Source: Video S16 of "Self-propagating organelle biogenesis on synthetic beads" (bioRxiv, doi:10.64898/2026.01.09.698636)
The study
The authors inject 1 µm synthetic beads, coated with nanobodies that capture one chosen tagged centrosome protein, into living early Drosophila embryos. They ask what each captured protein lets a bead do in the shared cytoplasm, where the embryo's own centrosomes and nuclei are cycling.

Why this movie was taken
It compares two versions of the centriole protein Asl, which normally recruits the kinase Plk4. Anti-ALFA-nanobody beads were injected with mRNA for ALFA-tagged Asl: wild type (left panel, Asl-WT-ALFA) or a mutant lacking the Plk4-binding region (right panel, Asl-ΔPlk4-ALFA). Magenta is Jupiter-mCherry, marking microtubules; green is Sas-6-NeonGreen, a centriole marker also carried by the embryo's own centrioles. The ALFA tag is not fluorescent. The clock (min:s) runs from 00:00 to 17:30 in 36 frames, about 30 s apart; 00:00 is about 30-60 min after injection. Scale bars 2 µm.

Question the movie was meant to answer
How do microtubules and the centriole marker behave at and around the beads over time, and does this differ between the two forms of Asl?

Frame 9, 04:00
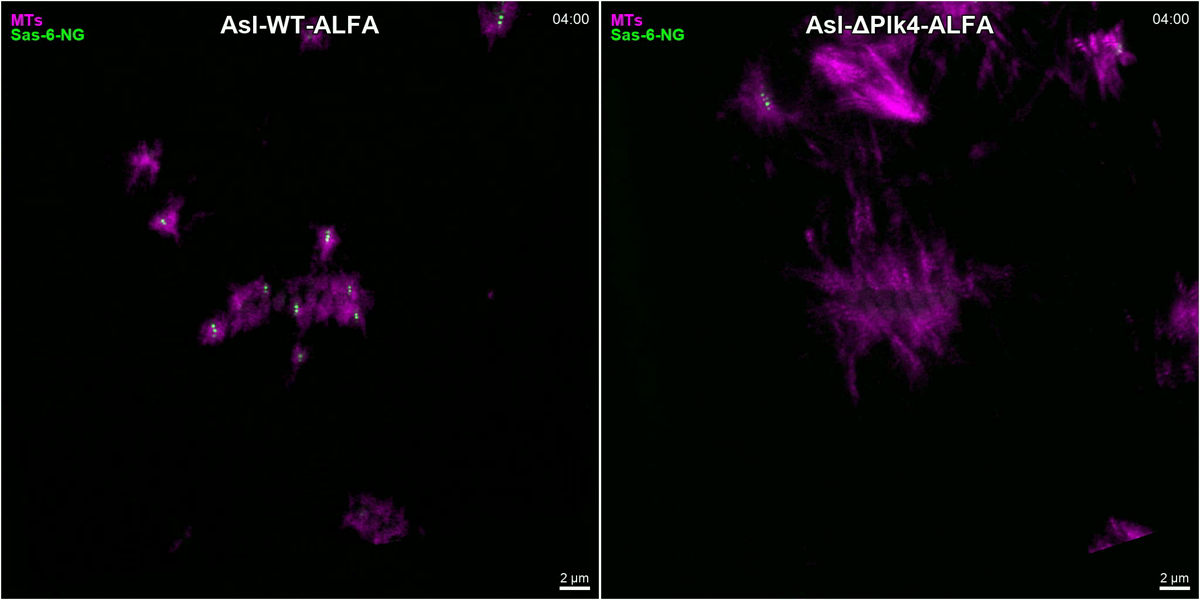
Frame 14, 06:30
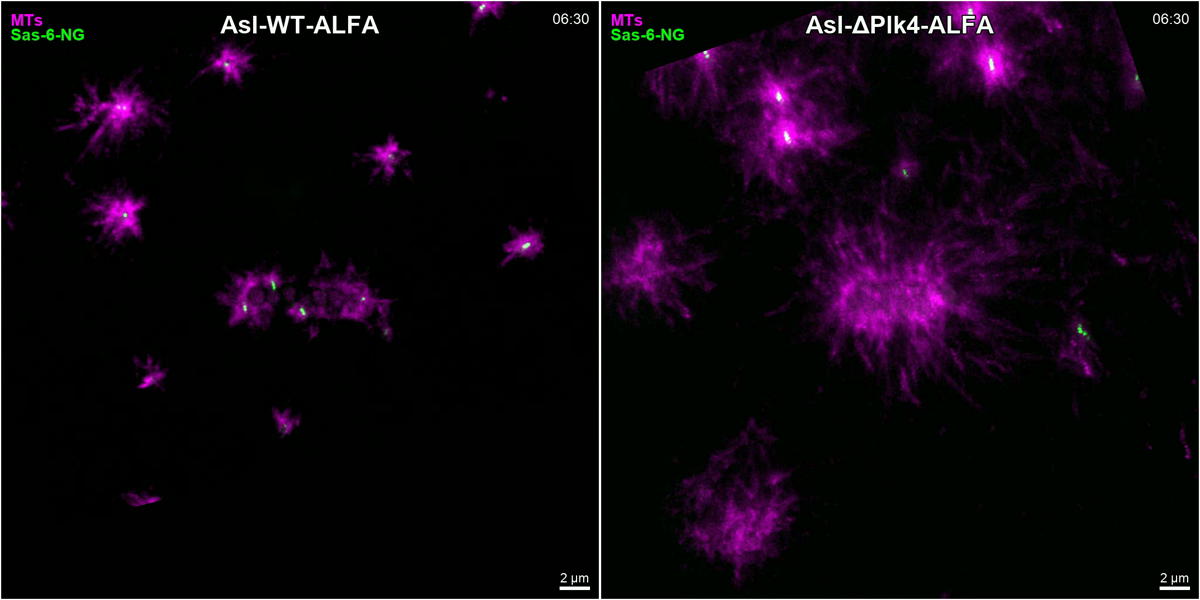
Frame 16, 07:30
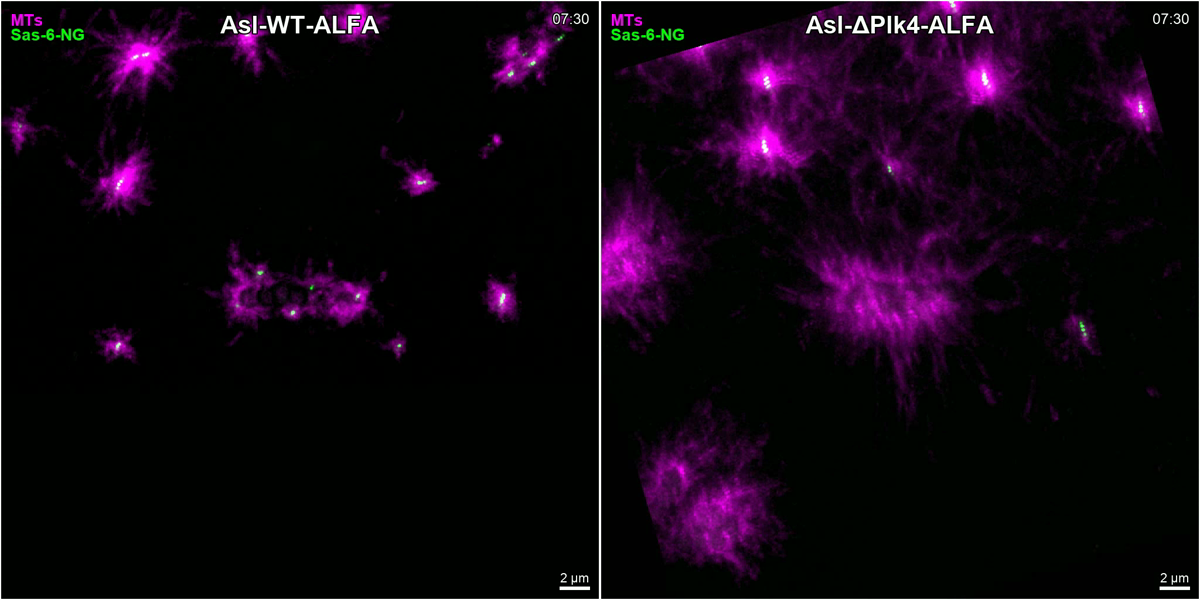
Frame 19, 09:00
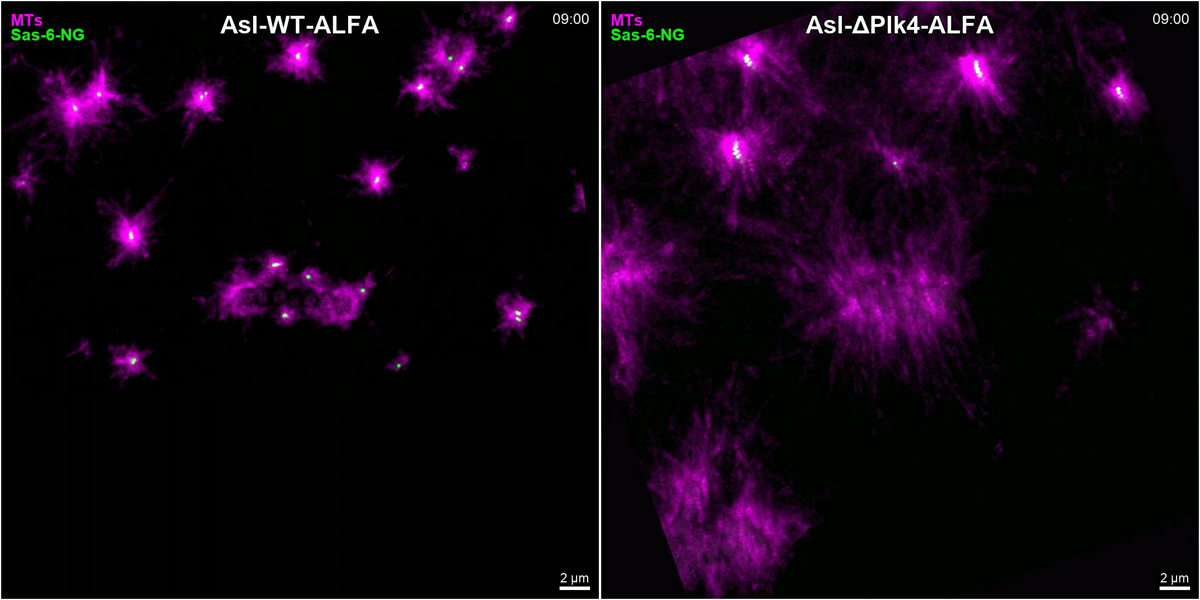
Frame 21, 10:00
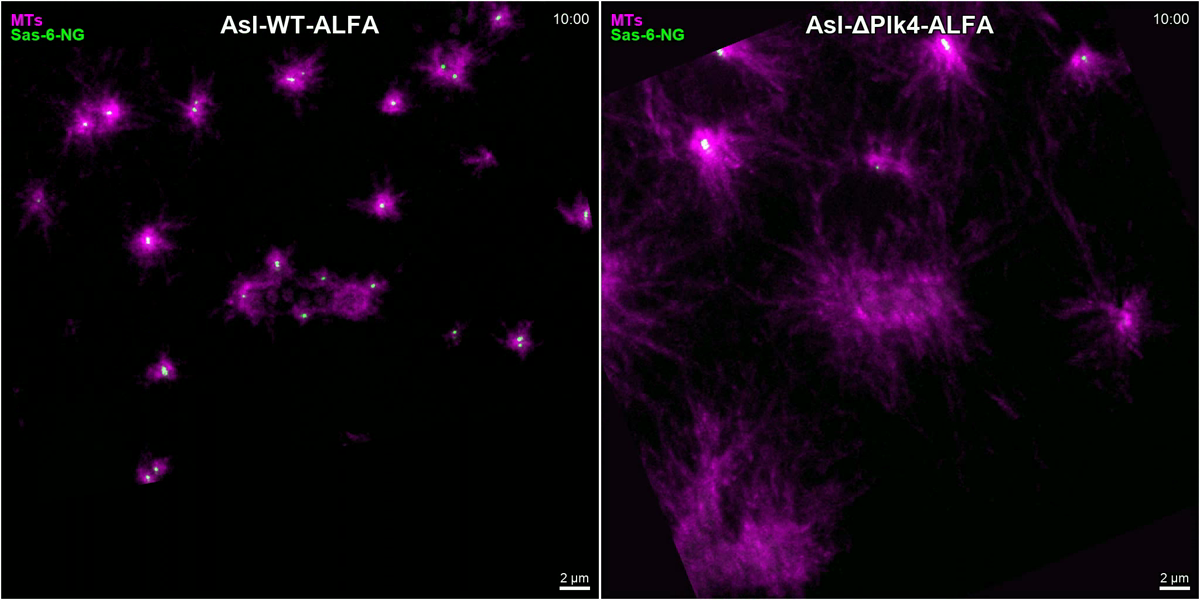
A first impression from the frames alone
Sas-6 bodies leave beads in two bursts that coincide with microtubule regrowth. Seen: one body separates at 04:00-05:00, another leaves the opposite end by 07:30, and three more probably leave at 15:30-17:30. No clear release occurs between, although foci remain attached with tufts. Asters and, in the other embryo, spindles suggest both windows follow mitosis. Known: centriole pairs disengage around mitotic exit. Inference: release could be a disengagement-like, cell-cycle-licensed step, with the bead acting as mother, or simple pulling and pushing by growing asters. Five events in one row are few, and the stage of this embryo is inferred.

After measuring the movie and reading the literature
Centrosome-like particles leave beads after mitosis
In this movie a clump of Asl-coated beads sheds new centrosome-like particles in two windows about 11 minutes apart, probably following mitosis, but only some of the other bead clumps checked show such bursts, and the authors already describe shedding after mitosis.

Two tests that the claim needs cannot be done here. The wild-type embryo shows no spindle, so its cycle stage is inferred, and nothing in these movies blocks separase, Polo, motors or microtubules. A third test, whether other Asl clumps also release in bursts, came out mixed.

The departures themselves are real. All five reported bodies can be followed off the one clump: two at 03:30-06:00 and three at 15:30-17:30, though automatic linking completes only two or three. Two bodies already off the row also move out in the first window. The gap is not entirely quiet: one body lifts about 1.9 µm and settles back. Microtubule regrowth is seen in the free asters, not in the row's own halo, which stays flat in the first window and is motion-smeared in the second. The mutant row has no foci in 36 of 36 frames.

Video S4 supplies the cycle phase, but on Sas-6/Ana2 beads. Three of four beads gain particles 1.5-3 min after telophase; in the next cycle two of four clearly do, up to 6 min after it. Release there follows mitosis and extends into interphase.

On Asl beads, one of four clumps tested is significantly periodic: in Video S20's SG-Asl panel ten exits fall at 04:00-09:00, none in the next 41 focus-minutes, then four or five (P about 0.001 or less). A simple largest-gap test is weaker (P=0.03-0.10). The Plk4 panel agrees with only two to four events. The Sas-4 panel (P=0.60-0.89) and the PCM-less beads of S18 (P=0.21-0.28) are not clustered. SG-Asl becomes visible just before departure, so it exaggerates bursts.

I therefore favour cycle-phased release as a tendency, with no strict gate. Disengagement and mechanical displacement by asters are both untested. S18 shows that bead PCM is not required, and explant work finds aster repulsion weak below 3 µm, which mildly disfavours pushing at the surface; the particles' own asters remain possible.

The paper already holds the core: Figure 3B reports separation after mitosis, Figure S7 counts CLiPs at the end of a cycle, and the S20 legend draws the comparison with disengagement. Asl loading at separation of real centrioles was published in 2014. What remains is release times for a handful of Asl clumps, and they disagree. The result is real in this clump and largely ordinary.

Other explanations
A. Mechanical: regrowing asters push or pull off particles already loose (about 40% as main cause). For: bodies perched 2-3 µm off also run outward in window 1; the upper-left body hovers before leaving in window 2; aster repulsion occurs in fly explants, although the same paper finds it inefficient, even weakly attractive, below 3 µm (PMC10911390), which counts against it at the bead surface. Against: row halo does not grow in window 1; S18 beads without Spd-2 still shed (6-9 tracked exits), so bead PCM is not required, though particles carry their own.
B. No fixed phase on Asl beads; S16 bursts by chance from few events (about 25%). For: S20 Sas-4 and S18 mutant are unclustered. Against: S20 SG-Asl and S4.
C. Changes of depth or focus (about 10%): foci fade at 06:30-07:00; outward tracks start at the row edge, which argues against.
D. Sample movement and realignment make window 2 (about 10%): smear at 14:30-15:00 and padding; but three bodies move in different directions relative to the row for 2 min afterwards.

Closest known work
Nearest: the source preprint 10.64898/2026.01.09.698636 (opened). Same: post-mitotic separation from Sas-6/Ana2 beads, CLiPs counted per cycle, SG-Asl loading compared with disengagement. Left as new: only release times for individual Asl clumps, and these disagree among clumps.
Nearest independent paper: PMC4046630 (opened): Asl loads on new fly centrioles as they separate from mothers at end of mitosis, and disengagement licenses reduplication. Same step at real centrioles; no beads.
PMC10911390 (opened): aster repulsion in fly explants, weak below 3 µm; bears on the mechanical rival.
Not opened (abstracts in search results): PMC4682042, PLK1/separase cleavage of pericentrin at mitotic exit; PMC7327525, Plk4 oscillation; PMC9210305, centrosome separation kinetics. The Aich and Gönczy manuscript cited by the source was not found.

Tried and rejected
My earlier reading that S18 PCM-less beads shed in clusters: withdrawn after tracking. Automatic puncta count round S4 beads: background peaks, discarded; replaced by strips of individual beads, where rows 4-7 were dropped because row 4 duplicates bead 3 and 5-7 are annotation arrowheads. Free doublets as an internal clock: split by motion, not used. WT row halo as evidence of regrowth: failed in window 1, motion-contaminated in window 2. S17: exit tracker gave 1-3 WT exits (02:00-03:00, about 10:30, 23:00) but also 1-3 false green exits in the ΔPlk4 panel, so it has no discriminating power there. S20 px/µm is approximate (about 18.5). Staging the WT embryo from the other embryo's spindles: rejected.

